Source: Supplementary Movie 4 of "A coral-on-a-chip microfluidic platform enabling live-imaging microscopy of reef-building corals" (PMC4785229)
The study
The authors make single coral polyps detach from small branches by raising salinity, settle them on glass in a microfluidic channel, and film live coral processes such as skeleton growth, bacterial infection and the response to light stress.

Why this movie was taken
It follows individual symbiotic algae inside a living single-polyp micropropagate (probably Pocillopora damicornis; the caption does not name the species) under high light, 1,500 µmol photons per m2 per s, with constant seawater flow at 24 °C. Each frame overlays bright field (grey, coral tissue), the coral's own GFP (green) and chlorophyll autofluorescence of the algae (red). Grey snake-like shadows in the background are the polyp's mesenterial filaments. Single panel, 10x objective. The caption states one image every 5 min over 12 h, but the file has only 36 frames, which would cover about 3 h at that interval, so the exact time span is unsure. No clock or scale bar is visible in the first and last frames.

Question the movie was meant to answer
How do individual algae, and their chlorophyll fluorescence, behave over time under high light, and do neighbouring algae behave alike?

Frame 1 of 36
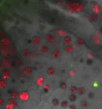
A living coral polyp houses dinoflagellate algae (Symbiodiniaceae), which in corals generally sit inside gastrodermal cells, each within a host-derived membrane, the symbiosome. The algae pass photosynthate to the host, which supplies inorganic carbon and nutrients. Chlorophyll fluorescence reports absorbed light that is neither used in photochemistry nor shed as heat, so it depends on both pigment content and quenching. At 1,500 µmol photons per m2 per s, light probably exceeds what photosynthesis can use. In other work, such excess damages photosystem II, generates reactive oxygen and can lead to pigment loss or expulsion of algae, which is bleaching. The movie tests whether algae sharing the same tissue and light follow the same course.

The symbiosis is still well populated, but its algae already differ. Most are intact, rounded cells whose patchy chlorophyll fits a lobed chloroplast. A few shine much more strongly, one almost uniformly, while some near them are faint. One bright, partial alga abuts a dark body, and other dark bodies lack detectable chlorophyll; these could be pigment-poor algae or host inclusions. Hazy patches are probably algae out of focus. Host GFP is diffuse in one tissue region and concentrated in a compact spot elsewhere. One frame cannot show whether light caused these differences.

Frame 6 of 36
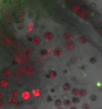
Most algae hold their places and keep broadly similar chlorophyll signal, so high light has not yet produced shared pigment loss. One alga, however, appears to bleach alone. The bright partial alga separates from its dark companion, loses about half its chlorophyll signal by frame 3 and nearly all the rest by frame 4, when a dark, cell-sized body with a trace of chlorophyll lies almost at its site. By frame 5 that trace is gone and two dark bodies lie together. Departure or lost focus would hardly leave such a body, so pigment loss, probably through degradation, fits best, although the link between bright and dark stages is inferred. Some of the dark bodies are therefore probably spent algae. Another one comes to abut an otherwise stable alga, showing that they are mobile.

The strongly fluorescent lobed alga shifts toward the near-uniform bright one, then stops beside it, while its neighbours barely move. Its outline passes through lobed and notched forms, so it is probably turning, though chloroplast rearrangement could contribute. It may be loosely held, or carried by a motile host cell.

Hazy algae appear and vanish between frames, most likely because flexible polyp tissue carries them through focus, so their fading is not bleaching.

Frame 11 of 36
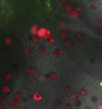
The algal population is splitting into a settled majority and a mobile, strongly fluorescent minority. Most ordinary algae keep their places and chlorophyll, as expected if host cells still hold them, so shared bleaching is still not evident. Other bright algae appear at new sites for single frames and are gone in the next, and a cluster now overlaps two settled algae. That turnover suits loose algae carried by ciliary flow in the gastric cavity, or algae riding on moving mesenterial filaments; expulsion from the polyp is not shown.

The near-uniform alga and its lobed neighbour touch, then separate, so they did not fuse. From frame 8 the near-uniform one shifts by more than half its diameter and its even fill breaks into lobes around a darker gap, while its total chlorophyll signal stays about the same; the pigment is being rearranged, or the cell has turned, rather than fading. It then vanishes within one frame, which favours departure over gradual pigment loss; whether it joined the cluster is unknown. The lobed alga remains, now C-shaped. Their high fluorescence may reflect weakened quenching, but pigment content is unmeasured.

One alga that looked dim beside haze at frame 6 shows ordinary chlorophyll as the haze clears, so its dim phase was not bleaching.

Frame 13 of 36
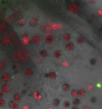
The polyp's own movement now reshuffles which algae are in view, while the settled algae stay put. The bright cluster leaves within one frame, and the two algae it overlapped reappear intact with ordinary chlorophyll, so it had been in another layer. One frame later, a new crowd of sharp and blurred algae occupies that region. A dark band carrying diffuse chlorophyll also enters beside it; this is probably a mesenterial filament or tissue fold bearing algae. The GFP-rich host tissue largely leaves the field, which fits tissue displacement better than loss of GFP.

The C-shaped alga keeps its place and its gap in roughly the same orientation, so it is not freely tumbling now, but its chlorophyll signal falls by about a third in two frames. That fits pigment loss or a chloroplast retracting to part of the cell, in this alga alone, although a small focus change could contribute. One body with barely detectable chlorophyll now appears dark, possibly through pigment loss, though focus could explain it. Several settled algae look patchier or ring-like against the brighter background, but most retain clear chlorophyll, so shared bleaching is still not evident.

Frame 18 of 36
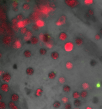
The most telling change is in one settled alga, which jumps in stages at a single site. Its ordinary, patchy chlorophyll at frame 15 becomes several times brighter with a darker notch at frame 16, then fills the cell as a strong, uniform disc at frame 17 that persists and widens slightly. This intermediate stage favours change within one cell over replacement by a mobile bright alga. It fits lost quenching or a disrupted chloroplast releasing more absorbed energy as fluorescence, since pigment synthesis would hardly be so fast. In other work on Pocillopora damicornis, light near 2,000 µmol condensed or fused the thylakoids alongside oxidative damage (PMC3851020), but this movie does not resolve thylakoids. The alga touching it stays patchy, yet its signal roughly doubles over the same frames.

The C-shaped alga goes the other way: its chlorophyll shrinks unevenly to about half its level at frame 11 and ends as a thin strip inside a dark cell outline, as in gradual pigment loss or chloroplast retraction.

Most other neighbours keep their chlorophyll, so the algae still show no shared response. A broad dark shadow, probably a mesenterial filament, crosses them without dislodging them, and GFP-rich host tissue surges back and withdraws. A settled alga also loses its dark companion without losing chlorophyll.

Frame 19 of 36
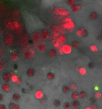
A second alga now shows the strong, uniform chlorophyll signal: where the fading C-shaped alga sat, a complete bright disc has replaced its thin remnant within one frame. Its history differs from the first alga to jump. Its signal is more than twice that of the remnant, no intermediate is seen, and its centre lies about a third of a cell diameter away. A mobile bright alga covering or displacing the remnant is therefore at least as likely as a late surge of fluorescence within the same cell, and a faint patch now lies beside it. The first alga to jump stays uniformly bright for a third frame.

Host movement explains much of the other turnover. Several softer-focused algae in the lower tissue shift together by more than one diameter past sharper, nearly stationary ones, which suggests two layers sliding across each other. Above them, the bright crowd and its dark tissue fold also rearrange, and some settled algae shift slightly, so the layers are not wholly independent. Most settled algae keep patchy chlorophyll, so the response to high light remains individual.

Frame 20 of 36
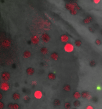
The first alga to jump now looks like a lasting resident of the settled tissue. The bright crowd leaves within one frame, yet this alga stays behind as a clean, fully filled disc. It shifts slightly in step with the patchy alga touching it and another close neighbour, as expected if the same host tissue carries all three, which further weakens the idea that it is a loose alga resting on top. The bright disc at the C-shaped alga's site also stays, with a complete outline, so brief rotation is an unconvincing explanation, but whether it is the same cell remains open.

Another settled alga, at the field's edge, starts to brighten in place: its signal about doubles within one frame while its chlorophyll stays patchy. Altered quenching or chloroplast disruption is plausible for such changes, but neither is measured.

The withdrawing crowd uncovers settled algae with ordinary, patchy chlorophyll, while oblique dark folds cross the upper tissue. Small, uneven displacements of those algae point to local tissue deformation. Several other bright algae vanish or change appearance, probably through transport or focus. Shared chlorophyll loss is still not evident.

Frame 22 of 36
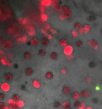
The alga at the field's edge completes its change to strong, uniform fluorescence in visible steps: the already brightened but patchy cell strengthens at frame 21, then fills into an even disc at frame 22, roughly in place below an alga that stays patchy. That sequence favours a change within one cell over sudden replacement, and fits weakening quenching or chloroplast disruption, although turning remains possible.

The disc at the C-shaped alga's site behaves differently. It becomes angular and then leaves its site, while a bright, notched cell appears about one and a half diameters away and nearby settled algae hold position. The disc probably moved and turned, but a smaller, lobed alga already occupied the new spot one frame earlier, so that cell may instead have brightened or been covered by another. Either way, this disc was less firmly held than the first alga to jump, which remains full beside its patchy partner.

Polyp motion brings the crowd back, first as haze and then as sharper clusters and rows, probably algae in a folded tissue or mesenterial filament. The settled algae beside it retain patchy chlorophyll, so shared bleaching is still not evident.

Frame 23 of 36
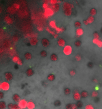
The polyp's tissue layers are sliding past each other again, which explains most of this turnover. The row of algae in the fold advances roughly as a unit, and several soft, faint algae among the settled ones, probably in another layer, appear displaced the same way by about one diameter. A bright pair near the field's edge probably made a similar shift. The settled algae move much less and unevenly, so their host tissue is only gently deformed.

The first alga to jump and the one at the field's edge both remain full discs, so their strong fluorescence outlasts this motion. A smaller settled alga, one of a side-by-side pair, has begun to brighten in place: its signal rises by more than a third in one frame while its partner stays dim and patchy. A soft alga overlapping it may add some light, so this is not yet certain.

The bright, notched alga is gone from its site. A body with barely detectable chlorophyll lies about one diameter away, but transport or loss of focus is likelier than sudden pigment loss. Most settled algae remain patchy, without shared bleaching.

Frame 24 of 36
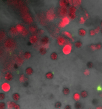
The two established, uniformly fluorescent algae keep their strong signal while much of the bright material around them is carried off, so their state is lasting and belongs to individual cells. The disc near the field's edge stays full and nearly in place as bright algae elsewhere in the lower tissue disappear. The first alga to jump also stays full while its partner remains patchy, now looking more ring-like under a haze of chlorophyll. Shared light alone therefore does not set the signal; differing photodamage or quenching is possible, but unmeasured.

The smaller alga that began to brighten is now filling in. The soft alga that overlapped it has cleared, yet its chlorophyll is stronger and more even, so a further settled cell is changing in place beside a neighbour that stays dim.

Polyp movement drives most other changes. The bright fold advances toward the first pair, turning from a branched strand into a thin crescent, probably as it bends or tilts. Other bright algae, including a touching pair, disappear within one frame, favouring transport or focus over bleaching. Settled algae shift slightly and unevenly, as in gently deforming tissue, and most retain patchy chlorophyll.

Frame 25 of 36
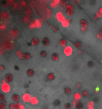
The polyp's moving layer partly withdraws, and two strongly, uniformly fluorescent algae appear side by side in the lower tissue. A similar touching pair lay close by two frames earlier and was gone one frame ago, so this is probably the same pair carried back or returned to focus. Transport can therefore deliver a full bright disc within one frame, which keeps replacement a serious alternative for the abrupt change at the C-shaped alga's site. It explains the staged brightening of settled algae less well: the smaller alga gains about another third in signal without leaving its place.

As the chlorophyll haze clears, the settled algae beneath reappear with ordinary patchy signal. One has a dark gap, perhaps a space between chloroplast lobes or an inclusion. The bright crescent is gone, and a thin dark line with a chlorophyll-bearing stretch lies nearby, probably a tissue fold seen edge-on.

The first alga to jump and its patchy partner now shift together by a similar small amount, consistent with shared tissue. The edge disc also stays bright. Most settled algae keep their chlorophyll, so shared bleaching is still not evident.

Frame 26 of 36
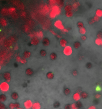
The polyp's two algal layers slide past each other again, and this shows which layer the bright algae belong to. Several soft, faint algae advance together by just under one diameter, and the bright pair moves the same way by a similar amount. The pair therefore probably rides in the sliding layer and merely overlaps the settled algae in view, so it tells little about how settled cells become bright.

The edge disc instead shifts slightly the opposite way with its settled neighbours, while the first alga to jump and its patchy partner barely move. Both discs therefore behave as residents of the settled tissue. The smaller alga also keeps its place, and its bright area spreads a little further across the cell.

The bright upper clusters also move in the sliding direction, bringing chlorophyll haze back over a settled alga. Its neighbour keeps its dark gap, so this feature is not momentary. Most settled algae stay patchy, without shared bleaching.

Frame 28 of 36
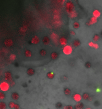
The polyp's algae-bearing fold leaves this focal view while the settled symbionts stay behind. The bright crowd first blurs, then is reduced to haze, as a dark tissue area with a rounded margin comes to lie over several settled algae; it is probably a mesenterial filament or fold. These algae keep their patchy chlorophyll, so the crowd's fading reflects transport or focus, not bleaching.

The mobile layer also changes course. The bright pair continues out of the field, then several soft algae appear displaced sideways toward the fold by more than one diameter, while settled neighbours shift little. This supports the pair riding in the sliding layer.

The first alga to jump and the edge disc remain fully bright. The smaller alga has now become a clean, even disc, about six frames after its signal began to rise and without leaving its place, so this conversion was gradual. Beyond the first disc, a dark body that showed no chlorophyll in the early frames now carries a faint signal within its outline. It may be a pigment-poor alga whose remaining pigment has become more fluorescent, though turning or focus could also expose it.

A tiny GFP spot brightens beside a settled alga, probably host material entering focus. Shared bleaching is still not evident.

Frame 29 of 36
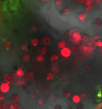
The polyp's fold sweeps back across the settled symbionts, now bringing both host tissue and algae. A dark area, probably a mesenterial filament or tissue fold, covers much of the central group, and a fresh crowd of bright and hazy algae lies just inside its rounded margin, next to the first alga to jump. That shared boundary supports the fold carrying these algae itself, rather than their drifting free. GFP-rich host tissue also returns at one corner and extends around the bright GFP spot at the opposite edge, so this is displacement rather than new GFP synthesis.

Most settled algae shift the same general way by less than one diameter, though unevenly, so the moving fold probably drags or stretches their host tissue. The first alga to jump, the edge disc and the smaller, even alga move with them and stay fully bright beside patchy neighbours. The tiny GFP spot on one settled alga nearly vanishes, as expected for a focus change. Shared bleaching is still not evident.

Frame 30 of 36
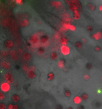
The polyp's fold swings away again, carrying its algae toward the other side of the settled tissue. The dark area clears from the central symbionts and the crowd beside the first alga to jump is gone. Bright clusters now lie farther up, and GFP-rich tissue retreats from the corner as chlorophyll haze enters there.

Three central settled algae now look darker than the chlorophyll haze around them. They probably absorb light from out-of-focus algae behind them, so their dimness is not pigment loss. This suggests that some moving algae lie behind the settled layer relative to the objective.

The first alga to jump, the edge disc and the smaller, even alga stay fully bright. The first alga's partner keeps a patchy body but has for many frames shone about twice as strongly as it did before that alga jumped; its extra brightness where they touch may include overlap or spilled light. Settled algae shift unevenly, fitting local tissue deformation, and most retain chlorophyll without shared bleaching.

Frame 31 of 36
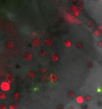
The first alga to jump has left its site within one frame, while its partner stays beside the empty space and shifts with the settled algae nearby. Those neighbours remain sharp and no dark body is left behind, so defocus or bleaching in place is unlikely; the bright cell probably moved away whole, by release from its host or carriage with a motile host cell or the fold. In Aiptasia anemones under heat or high light, algae are lost mainly by expulsion of intact cells (PMC4847765), but expulsion from the polyp is not shown here. A cell that brightened in place thus need not keep its place.

The partner is still patchy, yet shines about twice as strongly as in the early frames. With the disc gone, spilled light cannot explain this, so the partner had brightened too, only less.

The fold's algae retreat and the haze clears, so the three dark-looking central algae show clear chlorophyll again, confirming that they had not bleached. A broad shadow, probably a mesenterial filament, now covers much of the settled tissue. Diffuse GFP appears around one alga, now ring-like, and in a patch nearby, probably host material brought into focus. The edge disc and the smaller, even alga stay bright.

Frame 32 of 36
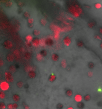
The polyp's fold swings back behind the settled symbionts, and the broad shadow, probably a mesenterial filament, clears. A branched, blurred mass of chlorophyll-bearing tissue and many soft-focused algae appear within one frame, so they were carried in or came into focus rather than being produced by division. Two central settled algae again look darker than the haze around them, although both showed clear chlorophyll one frame earlier. This repeat supports them absorbing light from algae behind, not losing pigment.

Around the ring-like alga, diffuse host GFP is reduced to a small spot at the cell's edge and the nearby patch disappears, while the alga itself becomes patchy. Rotation or a focus change explains this better than rapid GFP loss. Two faint algae beside it also vanish, probably by transport.

A strongly, uniformly fluorescent alga enters at the field's margin; whether it is the one that left cannot be told. The edge disc and the smaller, even alga stay bright beside patchy neighbours, so the difference between individuals persists.

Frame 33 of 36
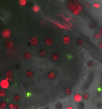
The polyp's algae-bearing fold withdraws while a broad shadow, probably a mesenterial filament, returns across the settled symbionts. The branched chlorophyll mass retracts into thin streaks, as if the fold were now seen closer to edge-on, and the soft algae disappear together. As the haze clears, the two dark-looking central algae again show patchy chlorophyll, which repeats the earlier recovery and argues against bleaching. A dark body beside one of them now lacks detectable chlorophyll; its earlier faint signal may have been haze.

Compact and diffuse GFP spots appear within the shadow. GFP material also came with the shadow two frames ago and faded when it cleared, so the filament probably carries it. The spot at the field's edge persists regardless and probably belongs to more stable tissue.

Several bright, soft-edged algae enter beyond the central group, by transport or focus. The edge disc and the smaller, even alga remain bright, while their neighbours stay patchy, so the algae still show no shared chlorophyll loss.

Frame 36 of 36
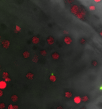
The polyp's fold makes one last pass and leaves, and most settled symbionts end with patchy chlorophyll. The fold broadens, then haze spreads over the upper algae and darkens two of them again; both recover as it clears, another sign that this dimming is not bleaching. Dark bodies without detectable chlorophyll appear around them in one frame, too abruptly for gradual pigment loss, so they were probably carried in or brought into focus.

Many GFP spots flare with the shadow and disappear, but a tiny one stays at the edge of one settled alga as that alga shifts slightly away. It therefore probably belongs to nearby host tissue, so not all compact GFP travels with the filament. Bright algae still come and go at the field's margin.

The settled algae end in graded states. The edge disc and the smaller, even alga stay fully bright; the departed disc's partner and the alga beside the tiny GFP spot remain patchy but shine nearly twice as strongly as early on; several central algae stay near their early level; and the once-dark body still carries its faint signal. Under shared light, neighbours thus differ markedly; photodamage or quenching may contribute, but neither was measured, and population-wide bleaching was not seen.

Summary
A coral polyp houses its algae in flexible tissue, so each alga's chlorophyll signal depends on both its own physiology and the movement of its host. Times are uncertain: 5 min per frame if the caption's interval holds, about 20 min if 36 frames span 12 h. Most settled algae kept their places throughout, but individuals changed. One bright alga dimmed to a dark body by frame 5, and a C-shaped one lost about half its signal by frame 18. One settled alga brightened in stages to a uniform disc over frames 16 and 17 (about 1.3 h or 5.5 h), an edge alga over frames 20 to 22, and a smaller one gradually over frames 22 to 28. Bright mobile algae became most numerous around frames 18 to 30. Moving folds, probably mesenterial filaments, repeatedly brought algae and haze across the settled layer. The first disc left at frame 31 (2.5 h or 10 h). At the end, two discs remained among patchy neighbours.

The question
The movie answers partly. Neighbouring algae do not behave alike: three settled cells became uniform discs in steps, two patchy ones roughly doubled in signal, several stayed near their early level and a few lost chlorophyll. Responses were not wholly independent either, since the first disc's partner brightened over the same frames (15 to 18) and stayed brighter after the disc left. The cause remains open. Rotation, focus and replacement complicate individual histories, most of all at the C-shaped alga's site, no low-light control is shown, and fluorescence alone cannot separate quenching, photodamage and pigment content. Neither population-wide bleaching nor expulsion from the polyp was seen.

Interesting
1. Bright, uniform fluorescence may be an early stage of loss. In the study's Movie 3, under stronger light (2,500 µmol), chlorophyll roughly doubled and many algae turned into bright discs by about 2.5 h; nearly all signal was gone by 8 h, with dark bodies left in the tissue. Here one bright alga dimmed to a dark body, while others left whole. Confidence is moderate, as two discs stayed. Longer tracking of the same cells in three dimensions, with a host-membrane label, could separate degradation from release.

2. Brightening is stepwise within one cell. Intermediates at one site argue against replacement for all three settled discs and suggest failing quenching or chloroplast disruption; light stress condenses or fuses thylakoids in Pocillopora damicornis (PMC3851020). Confidence is high about the change, low about its cause. Single-cell Fv/Fm, fluorescence lifetime imaging and a viability dye, with low-light controls, would help.

3. A dark body showed almost no chlorophyll until about frame 19, then a faint, lasting signal at one site. Some dark bodies may therefore be pigment-poor algae rather than host inclusions. Confidence is low, as focus or rotation could expose pigment. Optical sections and an algal nuclear stain would test this.

